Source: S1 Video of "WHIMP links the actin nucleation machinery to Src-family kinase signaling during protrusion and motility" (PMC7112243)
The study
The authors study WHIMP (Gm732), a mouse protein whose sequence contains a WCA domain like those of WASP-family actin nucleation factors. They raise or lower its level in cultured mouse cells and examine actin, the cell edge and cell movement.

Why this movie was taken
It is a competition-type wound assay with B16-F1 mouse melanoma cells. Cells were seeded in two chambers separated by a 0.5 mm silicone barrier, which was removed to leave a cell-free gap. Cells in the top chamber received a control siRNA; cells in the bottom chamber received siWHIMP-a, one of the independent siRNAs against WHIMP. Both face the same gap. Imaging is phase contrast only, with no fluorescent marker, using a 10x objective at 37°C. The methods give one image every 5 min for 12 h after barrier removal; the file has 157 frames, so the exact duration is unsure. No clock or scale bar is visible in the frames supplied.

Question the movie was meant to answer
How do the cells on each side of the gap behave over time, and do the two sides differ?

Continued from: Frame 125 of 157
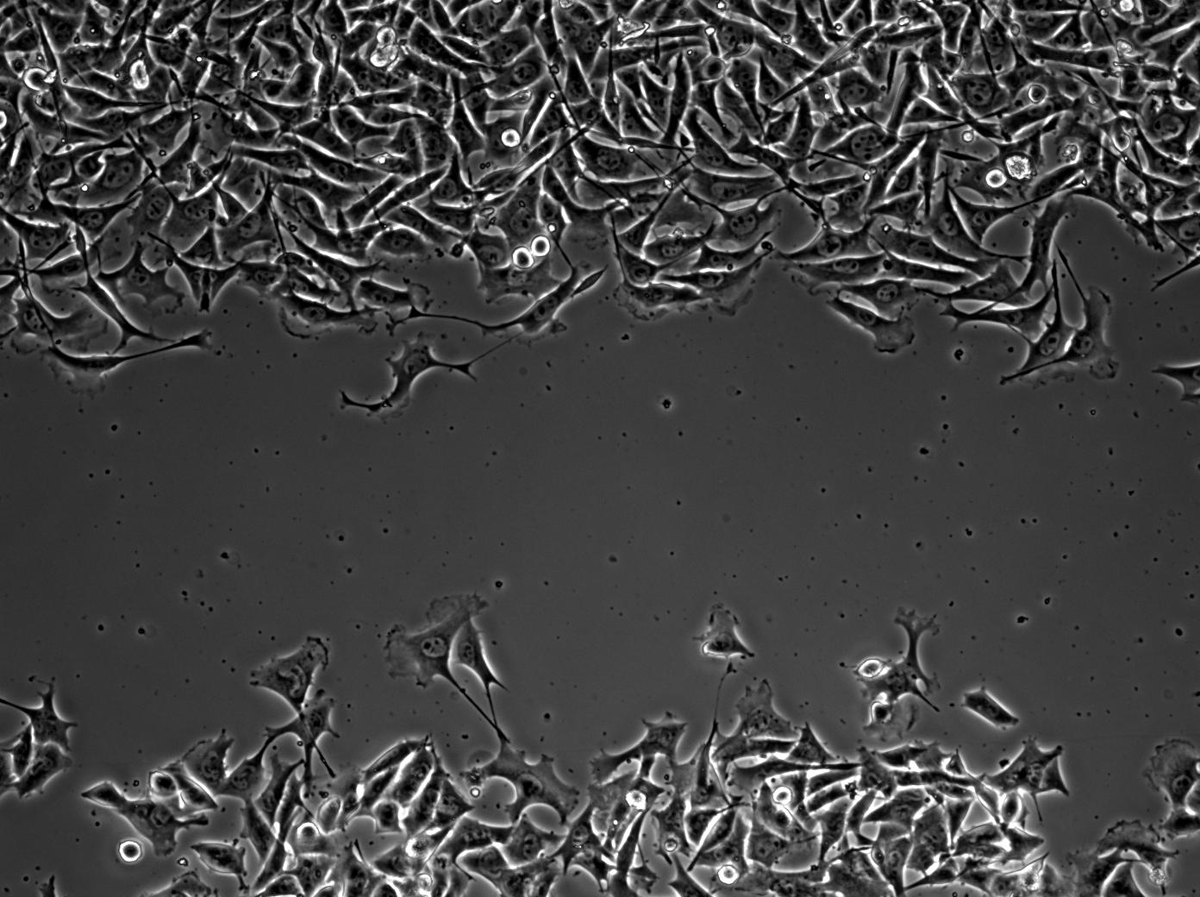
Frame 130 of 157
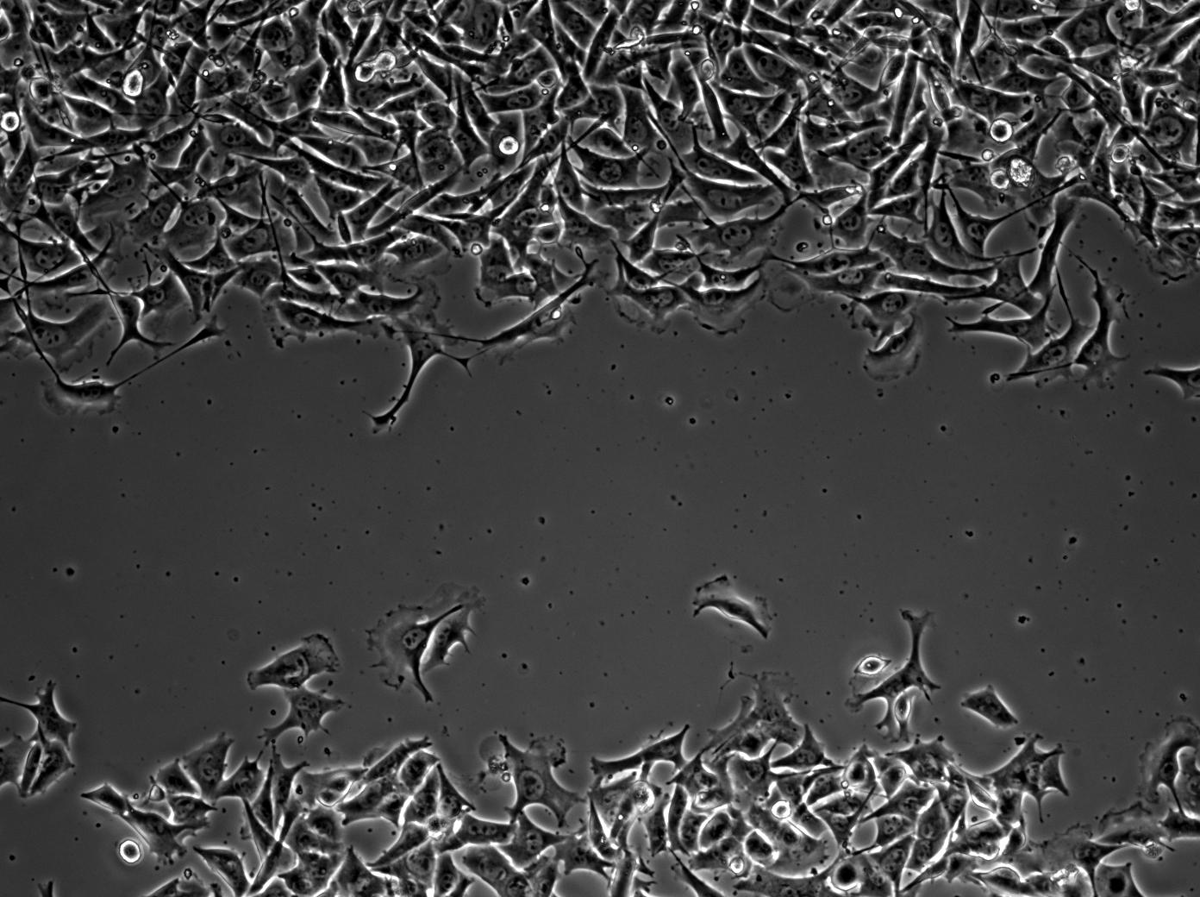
Rear release now turns into real travel for one WHIMP-depleted cell, but not for the lone pair. The compact triangle that had just freed its tail widens its reduced fan within about 10 minutes, then reshapes into a crescent that carries its body farther into the gap. Losing the anchor probably let one lamellipodium dominate. In the lone pair, the rears let go one after the other: the fan-bearing cell loses its tail at about 10 minutes, while its partner's stays taut for another 5 and then releases by the next image. Both cells gather forward, but the broad fan spreads sideways and homeward, so its outer edge hardly gains. Release helps only when a stable edge points outward.

The many-armed knockdown group loses its homeward lamella and one bright lobe, while the other lobe stays round.

Among controls, the newly divided daughters flatten within about 20 minutes, rejoining the border. Two border cells carry crescent fans outward. The free leader straightens its curved arm into the gap, but its body shifts little and the advancing sheet catches up with it.

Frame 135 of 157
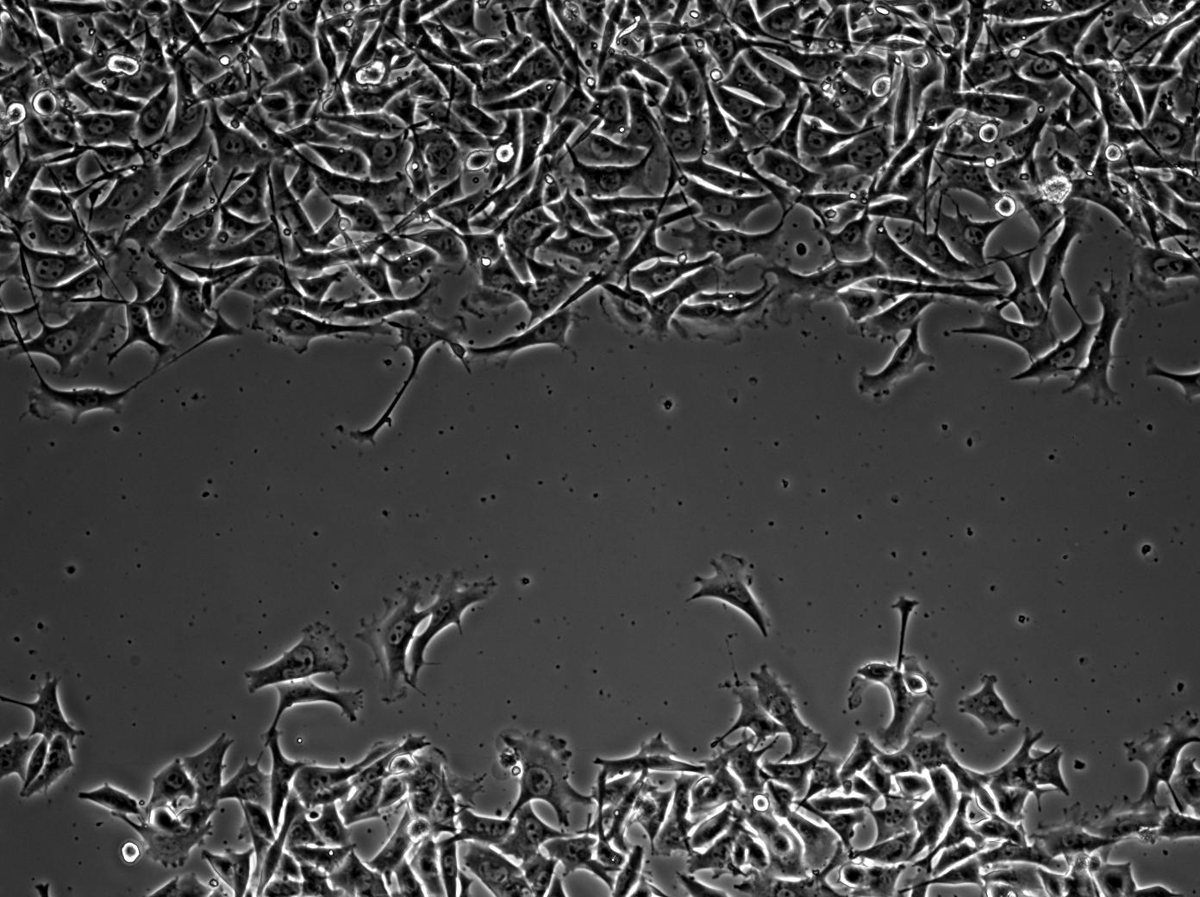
The travelling WHIMP-depleted cell gains a little more of the gap, but its crescent does not last. Within about 25 minutes it contracts sideways into a triangle with a narrower outward fan and two trailing corners, one still anchored where the rear had been. Renewed adhesion there probably slows the body. In the lone pair, the broad sideways fan shrinks while the slimmer partner elongates and spreads its own gap-facing tip, so the lead seems to change between cells.

The many-armed group's round lobe flattens into a hooked lamella, making reversible rounding more likely than death; its long arm thins to a thread, and another bright lobe appears beside it. In the central cluster, the broad fan narrows into two slender cells.

Among controls, one crescent collapses over 10–15 minutes into a spindle with a small fan, yet its body moves outward. The free leader's arm swings sideways without clear advance. The granular control cell shifts position, probably carried by moving neighbours.

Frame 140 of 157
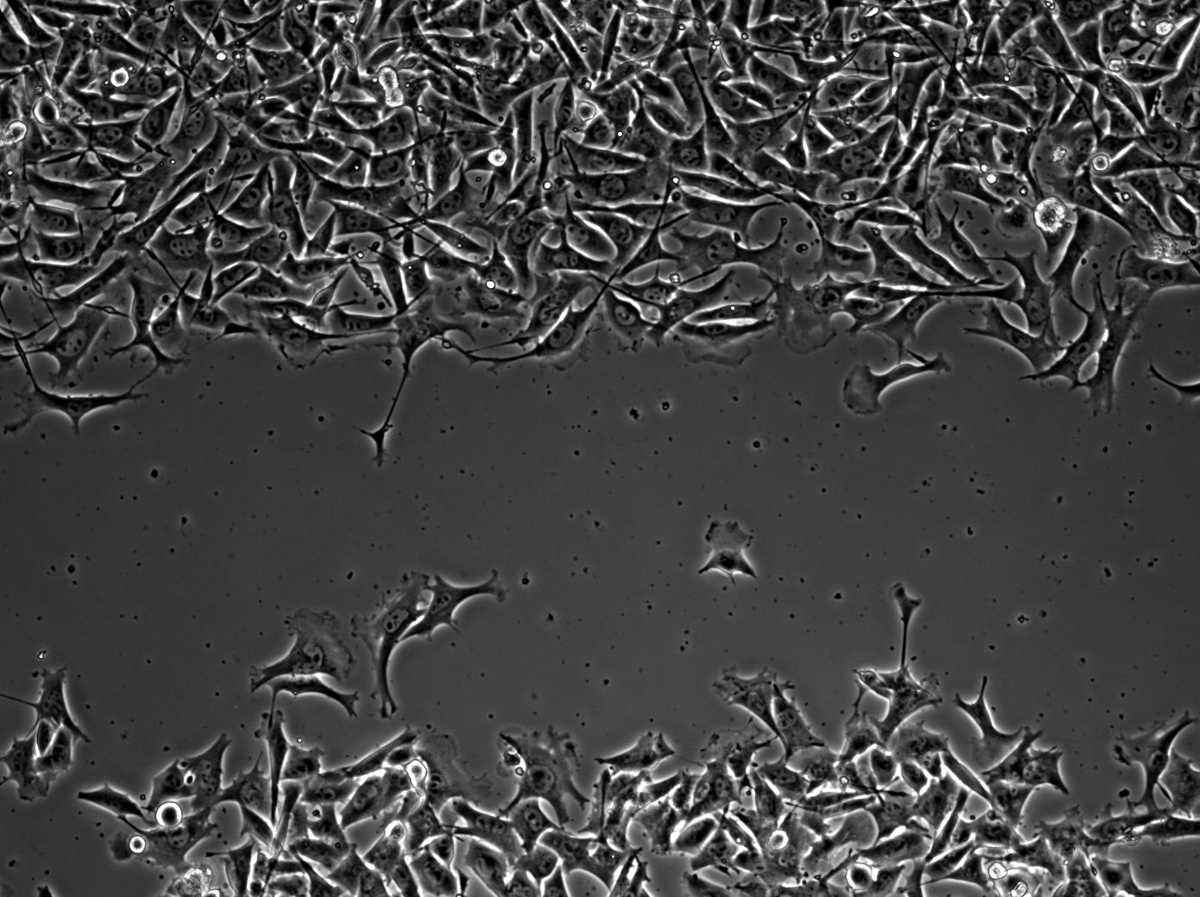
The travelling WHIMP-depleted cell frees its anchored corner and gains ground again. Over the first 10 minutes its fan turns straight into the gap while the rear stays pinned; within roughly the next 10 minutes the long corner shortens and the body gathers forward, probably because myosin tension broke the renewed adhesion while an outward lamellipodium supplied traction. The lone pair gains less: the slimmer partner draws in its tail but points along the gap, while its neighbour's broad edge narrows above a long homeward tail. In the many-armed group the second bright lobe flattens, again favouring reversible rounding; the compact cell beside it withdraws into spikes.

Among controls, the spindle rebuilds a smooth, broad lamellipodium within 10–15 minutes, while nearby border cells spread wide fans. The free leader's arm turns into the gap with a small forked tip, yet its body lags.

The granular control cell becomes a round, beaded mass, supporting death. A small bright body beside it abruptly becomes a dark, granular disc, perhaps after membrane rupture.

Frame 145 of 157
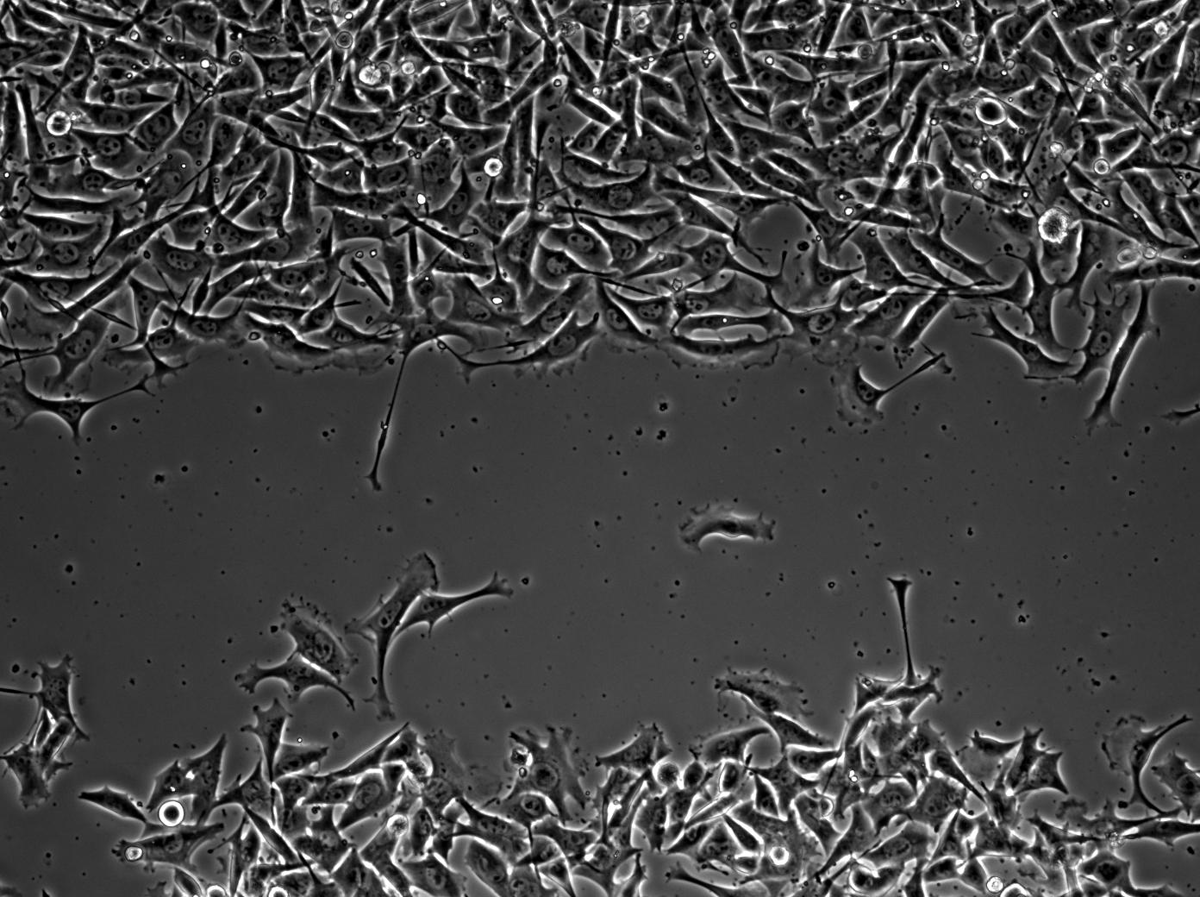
The travelling WHIMP-depleted cell turns a narrow fan into one broad leading edge, showing again that a freed rear lets its lamellipodium dominate. Over about 10 minutes the trailing corners reduce to a single side tail; over the next 10 the tail is drawn in and the cell spreads into a shallow crescent. The rear catches up more than the front gains, probably because myosin shortens the cell once adhesion yields. In the lone pair, one cell rebuilds an outward tip, yet its long tail stays anchored; the slimmer partner still points along the gap. In another group, the outward arm stays long and taut without advancing.

Among controls, the leader that rebuilt its lamellipodium gathers its nucleated body behind it while its tail thins to a thread. The tethered leader's arm lengthens, but its body lags. One border cell peels away from its neighbour as an outward-pointing spindle. Behind the front, a control cell rounds up within about 10 minutes, perhaps entering mitosis.

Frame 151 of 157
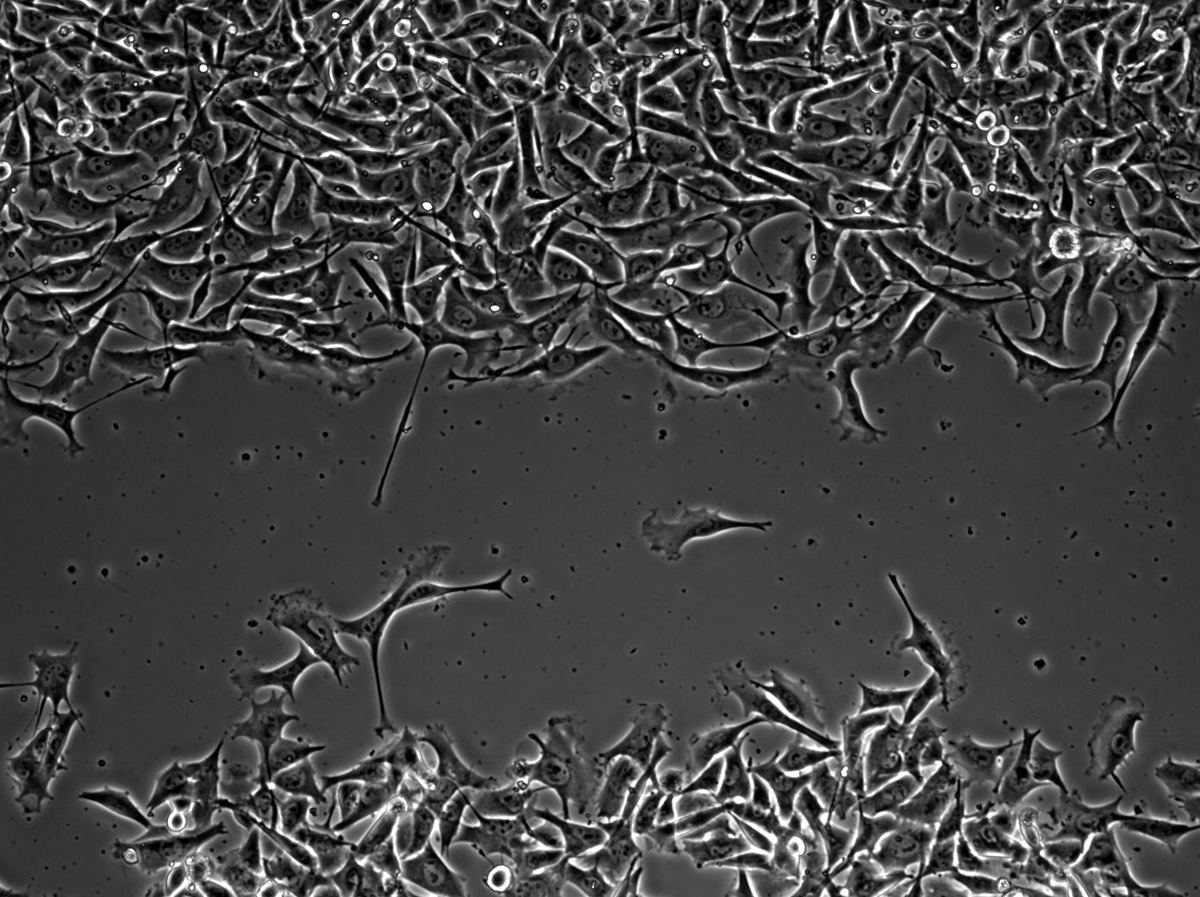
The travelling WHIMP-depleted cell turns again before its freed rear can give sustained advance. Its shallow gap-facing crescent becomes lopsided within about 15 minutes, then one end grows into a ruffled fan while the other narrows to a tail, leaving the cell pointed along the gap. Actin assembly has probably shifted to that end.

Elsewhere, a long, taut knockdown arm finally pays off. Its tip stays put while a nucleated body slides up behind it over about 20 minutes, nearly leaving its group, so traction moved the body without new extension. A broad lamella then opens on its flank, not its tip. Another knockdown cell withdraws its tail and becomes compact, whereas the lone pair stays anchored.

Among controls, the thread-tailed leader loses its tail within 5 minutes and stretches into the gap, but its fan narrows to a forked foot. The tethered leader's body still lags. Rounded cells become pairs on both sides, so division continues in both populations.

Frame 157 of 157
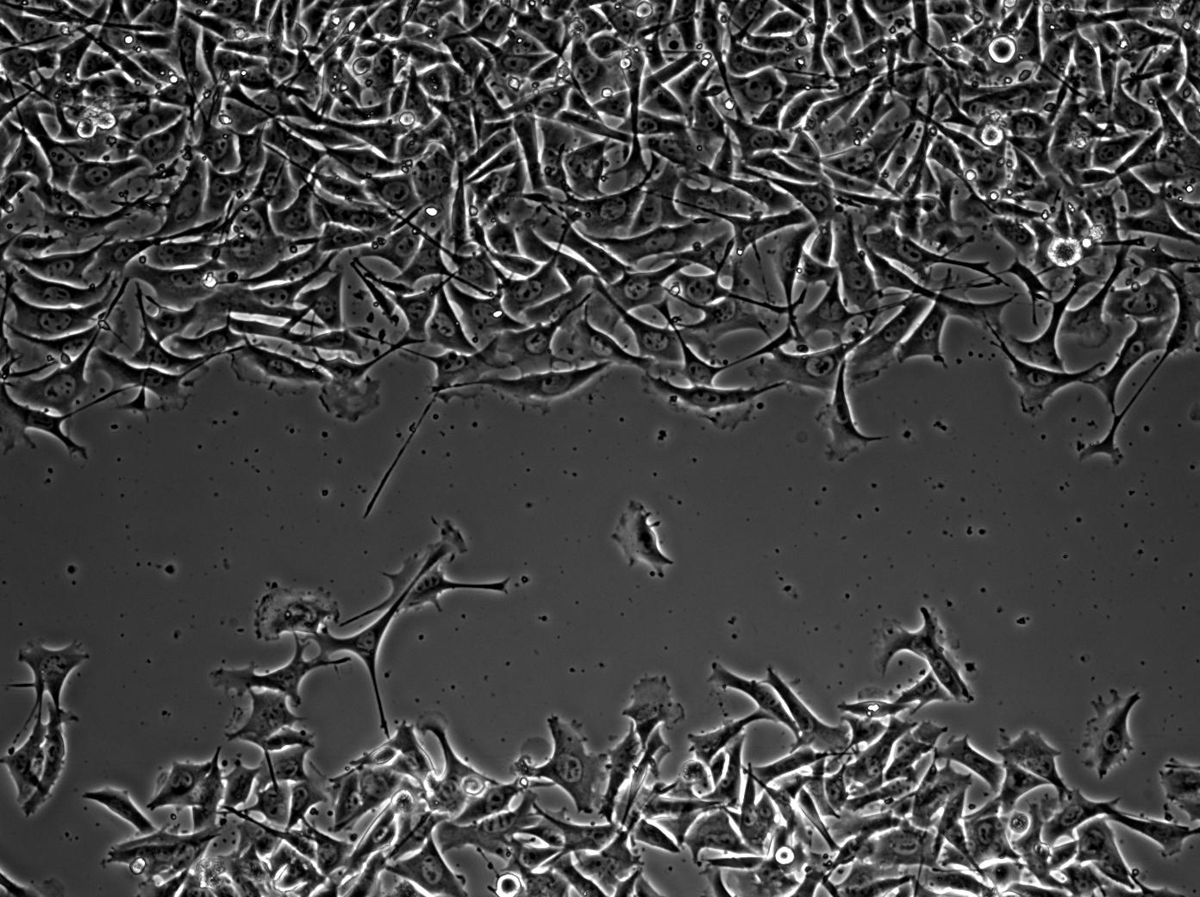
The movie ends with the gap open: the control sheet has advanced broadly, while WHIMP-depleted cells have invaded mainly as loners and small groups. The travelling depleted cell shows why movement need not become advance. Its tail stays taut for about 10 minutes, then retracts over the next 15–20, probably as myosin overcomes adhesion. The body catches up behind a crescent facing along the gap.

The knockdown cell with a taut outward arm loses that tip, and its flank lamella shifts toward the outer end as the cell shortens. The lone pair remains anchored, its outward fan narrowing to a lobed tip, while a neighbour opens a broad, rounded lamella.

Among controls, border cells also widen and lose thin lamellae within minutes, yet cells close behind hold the front. The tethered leader's arm thins to a thread, its tip barely gaining.

The movie supports impaired collective advance after depletion, through protrusions that form but often fail to persist or stay directed. Lower density, weaker adhesion and the lack of an actin marker leave the mechanism unproven.

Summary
B16-F1 cells advance by coupling a lamellipodium, traction and rear release; a sheet also needs followers to hold the ground its leaders gain. Times assume 5 min per frame. Control border cells spread fans after about the first half hour and led invasion by 100 min. Leadership then passed between cells while others filled in. The control front moved at a nearly steady pace, crossing about a fifth of the gap by 6 h and about 44% by 13 h (roughly 17 µm/h if the gap is 0.5 mm). The WHIMP-depleted edge first receded by about 4% of the gap over 3 h, mainly at its sparse flanks, regained its starting line near 8 h and ended only about 7% ahead of it, small groups included. Depleted cells changed shape throughout and built broad fans. Many collapsed, slid sideways or reversed within 10–30 min, though a few lasted 50–70 min while their cells travelled along the edge. One pioneer entered the gap near 6 h, turned by 7–7.5 h, drifted slightly homeward and lost its fan after meeting an outward-moving neighbour at about 7.7 h. From 10 h, one depleted cell freed its tail and travelled outward before turning along the gap, yet the compact population behind shifted little. Both populations divided, and the gap stayed open.

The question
The two sides differ. Controls advanced as a broad, nearly continuous front, whereas depleted cells invaded mainly as loners and small groups (compare frames 1, 72, 104, 130 and 157). The movie answers the behavioural question clearly for this field, but the cause only partly. Depleted cells still made lamellipodia and moved (frames 72 and 130), so the defect appears to lie in persistence, direction and collective progress rather than motility itself. Starting density, attachment and cell health also differed, and crowding could have helped the controls. However, in the companion movie with a second siRNA (S2 Video) the depleted side starts confluent and still advances only about 40% as far as its control, so low density alone is unlikely to explain the lag. Without rescue or an actin marker, neither movie shows that WHIMP acts through actin assembly.

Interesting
1. The farthest depleted loners reached about three-quarters as far as the control front. Knockdown may vary between cells, or release from neighbours may permit migration. The observation is firm, the cause uncertain. Test by staining WHIMP after tracking, and by tracking sparse cells.

2. Depleted cells often kept taut tails while fans persisted, then released them within 5–10 min. Slow adhesion turnover could limit advance, although a stalled control leader was also tethered and release alone often failed to help. Confidence is moderate that release limits some cells, low that depletion causes it. Test by measuring paxillin turnover and tail lifetime in both populations, with rescue.

3. Two depleted cells held touching lamellipodia briefly, then one lost its edge and repolarised; the pioneer also lost its fan on contact while its neighbour's fan swung away. This suggests contact inhibition of locomotion, at low to moderate confidence because fans also collapsed without contact. Test with controlled collisions and a Rac sensor, comparing control, depleted and rescued cells.

